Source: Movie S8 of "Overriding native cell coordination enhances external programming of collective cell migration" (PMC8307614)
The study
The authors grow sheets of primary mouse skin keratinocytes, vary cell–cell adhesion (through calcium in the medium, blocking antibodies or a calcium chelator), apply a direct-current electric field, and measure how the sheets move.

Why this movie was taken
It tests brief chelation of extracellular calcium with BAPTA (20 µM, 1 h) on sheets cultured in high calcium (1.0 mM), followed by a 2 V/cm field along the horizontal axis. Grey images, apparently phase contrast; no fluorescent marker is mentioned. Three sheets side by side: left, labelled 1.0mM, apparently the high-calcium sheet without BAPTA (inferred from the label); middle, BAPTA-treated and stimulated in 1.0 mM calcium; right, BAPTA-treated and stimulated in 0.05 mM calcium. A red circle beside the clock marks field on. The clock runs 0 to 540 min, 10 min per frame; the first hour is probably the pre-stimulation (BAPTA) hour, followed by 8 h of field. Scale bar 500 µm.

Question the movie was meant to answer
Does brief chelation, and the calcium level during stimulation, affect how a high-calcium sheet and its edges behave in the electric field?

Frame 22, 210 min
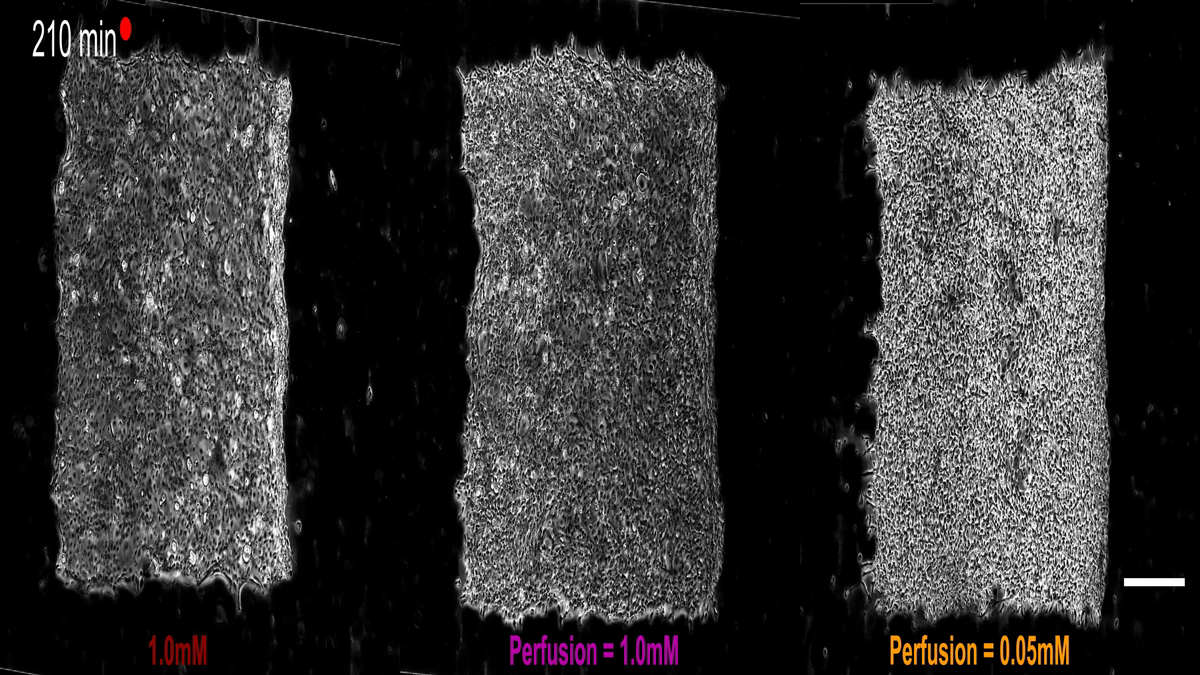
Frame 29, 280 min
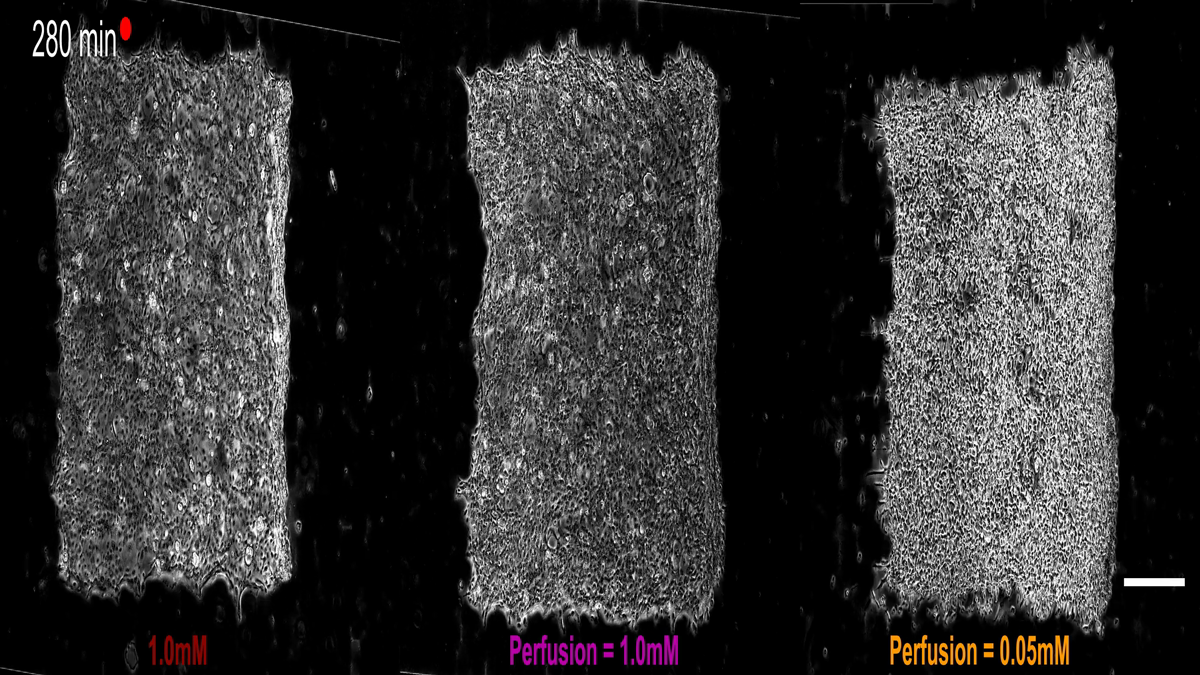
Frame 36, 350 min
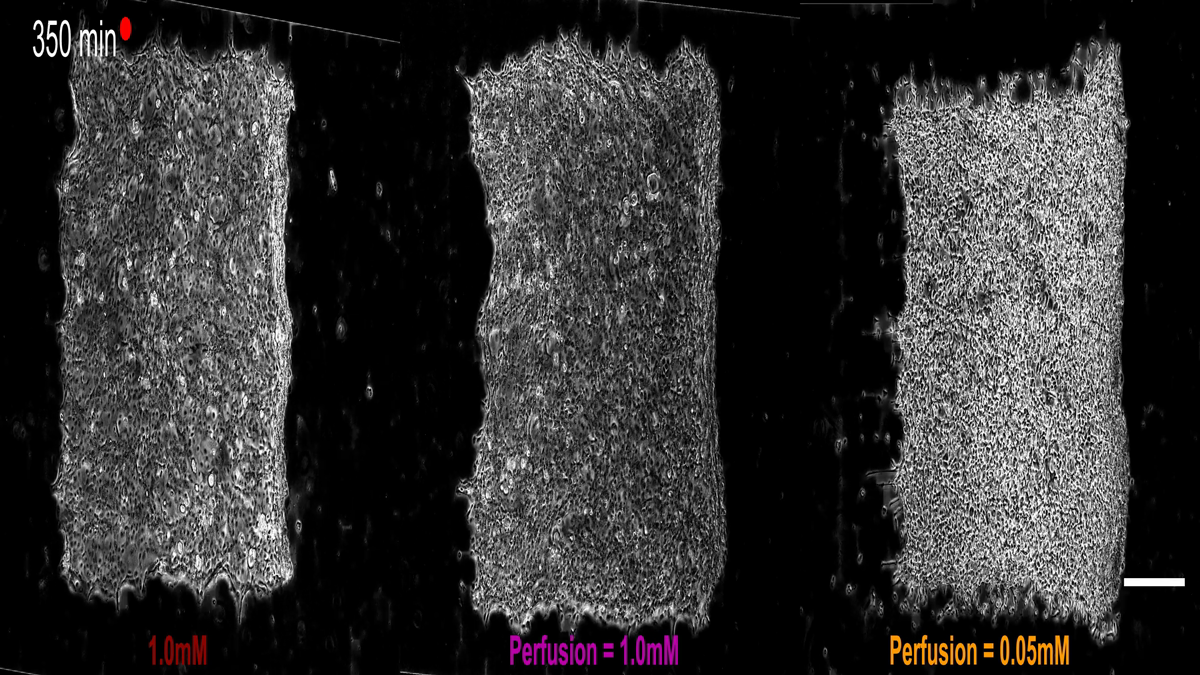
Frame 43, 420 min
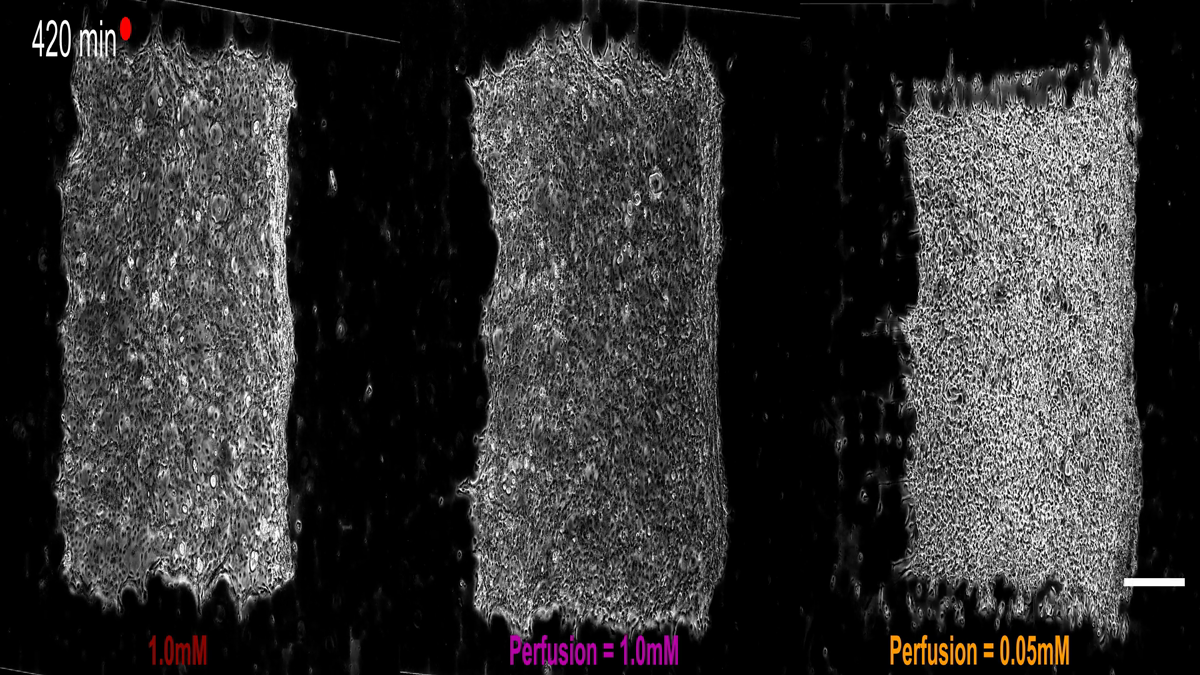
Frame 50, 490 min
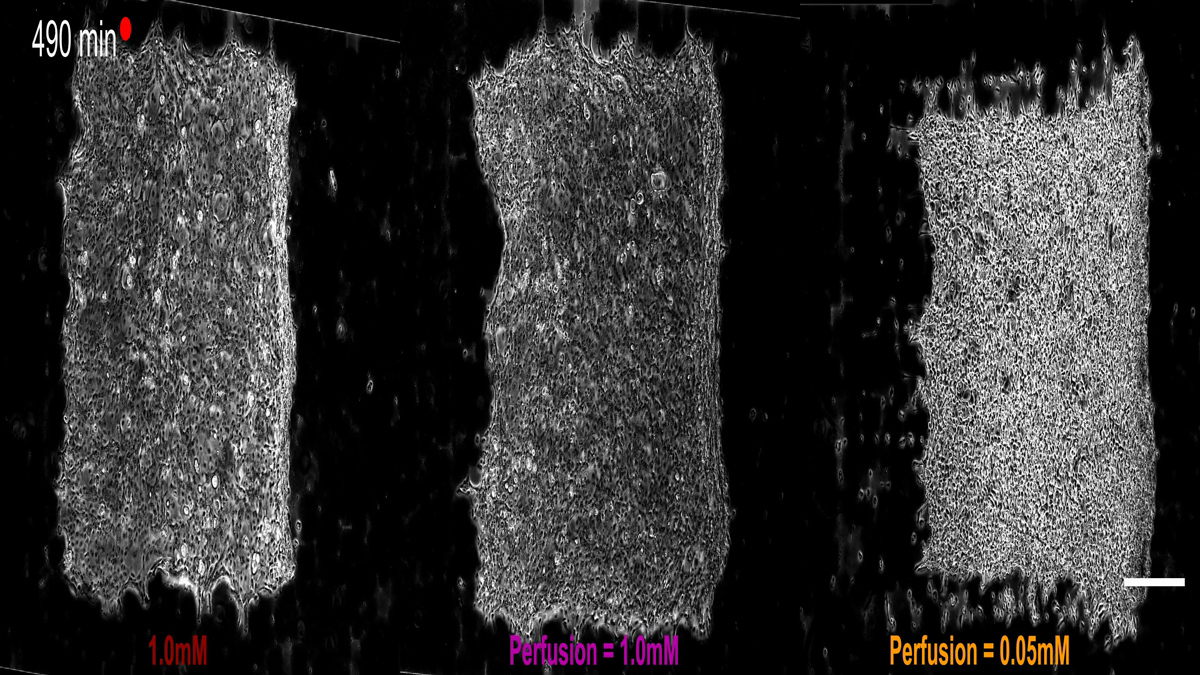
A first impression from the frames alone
Cells that lose contact at the rear largely stop, while loosely tethered lateral strands keep pace. Seen: single cells and small groups behind the rear stay near where they were dropped although the field is still on, while lateral strands still joined to the body travel as fast as it does. Weak adhesion alone should let detached cells crawl freely. Inference: sustained migration may need minimal neighbour contact or crowding, or shedding may select damaged or strongly anchored cells.

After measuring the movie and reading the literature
Dropped skin cells stall behind the moving sheet
In two movies of skin-cell sheets grown in high calcium and briefly chelated, most cells dropped behind the moving sheet stay put (35 of 49 isolated tracks) and few stain as damaged, while cells dropped by sheets with other treatments more often creep forward, so losing neighbours is not enough to explain the stalling; the cause is untested.

What cannot be settled comes first. The sheets whose dropped cells stall had both high-calcium growth and BAPTA, and the contrast sheets had neither, so these two causes cannot be separated. There is one sheet per condition in each movie, and no marker of adhesion or differentiation.

When the chelated high-calcium sheet is driven to the right in 0.05 mM calcium, its rear frays and drops cells. The stalling is real for most: the rear edge advances 87 µm/h, while 21 of 32 isolated tracks behind it move below 10 µm/h; 4 of 32 exceed 30. There is no drift. The lateral half does not hold as written. Off-body lateral cells average 18-51 µm/h, below the sheet, though tracking underestimates them, and strand cells at the rear corner are dropped in turn. The grey bridges that suggest tethers look like processing artefacts.

Movie S9 repeats the treatment with a damage dye. There 14 of 17 isolated tracks move below 10 µm/h, none above 30, and 15 of 17 are dye-negative. Gross death is therefore unlikely as the main cause; sublethal damage is not excluded. Lateral cells in S9 also lag, so the rear-lateral contrast does not repeat.

Is isolation enough to stop a cell? By the same rule, cells left behind in other sheets exceed 30 µm/h in 15 of 39 tracks (0.05 mM), 27 of 78 (0.05 mM + DECMA) and 25 of 71 (0.3 mM + DECMA). So isolation is not enough. Individual human keratinocytes also migrate to the cathode in a published study. Several results limit the contrast: a quarter to two fifths of those contrast tracks also stall, the mean intervals of S8 overlap theirs, an untreated 0.3 mM sheet is as slow as S8 on only 8 tracks, and mistaken links could raise speeds in the denser sheets. Isolated cells lag their sheet everywhere, so contact may still help.

My reading is that a moving sheet drops its slow or anchored cells, and that this treatment enlarges that group. Part is unavoidable selection: only cells slower than the sheet can fall behind. Rear tails before release fit anchorage, but that is inference.

The paper's Fig. 5 plots the sheet and leading edge, and Fig. 5G shows dropped cells, but the passages I read do not discuss their motion. Six searches found no direct precedent. Slow cells left behind are ordinary; the treatment contrast is a weak lead.

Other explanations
1. Contact or crowding needed. For: speed falls with distance in S8 and S9; isolated cells lag the sheet in all movies. Against: 15 of 39, 27 of 78 and 25 of 71 isolated tracks exceed 30 µm/h in S2/S6; isolated lateral cells move in S8. About 0.15 as the main cause.
2. Dead or damaged cells. For: 2 of 17 strict tracks EthD-1 positive (9 of 121 looser ones); the dye misses sublethal damage. Against: the negatives are equally still. About 0.1.
3. Pure tautology: slow cells are by definition left behind. For: true in all movies, including those with some stalled stragglers. Against: does not explain the lower share of moving stragglers in S8/S9. Part of the best explanation; about 0.1 as all of it.
4. Tracking or static debris. Footprint filter and lack of drift limit it; the same tracker finds moving isolated cells elsewhere. About 0.05.
Within the best explanation, a lasting effect of the chelator rivals calcium history and cannot be separated here.

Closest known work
Nearest that I opened: PMC10349865 (passages). Same: individual human keratinocytes, and clusters, migrate to the cathode, so contact is not required. Differs: human cells, other medium, no parent sheet, no shed cells.
PMC8307614 (source, passages): same movies; weaker adhesion speeds sheets; shed cells are not measured in what I read.
Not opened, abstracts only: PMC10925272 (uneven speed in electrotaxing sheets), PMC10365154 (leader-cell polarity in HaCaT sheets).
Left as new: only the measured speeds of stragglers, with most stalled in the two BAPTA sheets and more moving in the others. Six searches of openly licensed titles and abstracts cannot rule out a precedent.

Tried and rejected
First tracker on raw pixels ignored the anisotropic scale; repeated in micrometres. Neighbour count alone did not separate moving from still cells consistently. Tracks inside the dense body are too slow (medians 24-48 µm/h against edges of 57-108), so edges are the reference; the same bias may affect lateral strands. In S9 after the field, shed cells also stay near 0, but the whole sheet stops and calcium is restored, so it tests nothing about contact. S4 (small groups, 0.3 and 1.0 mM) was viewed but not tracked and has no 0.05 mM condition. S10 is too coarse. No significance test between movies was run: tracks are not independent and each condition is one sheet. Individual links in the contrast movies were not verified by eye.

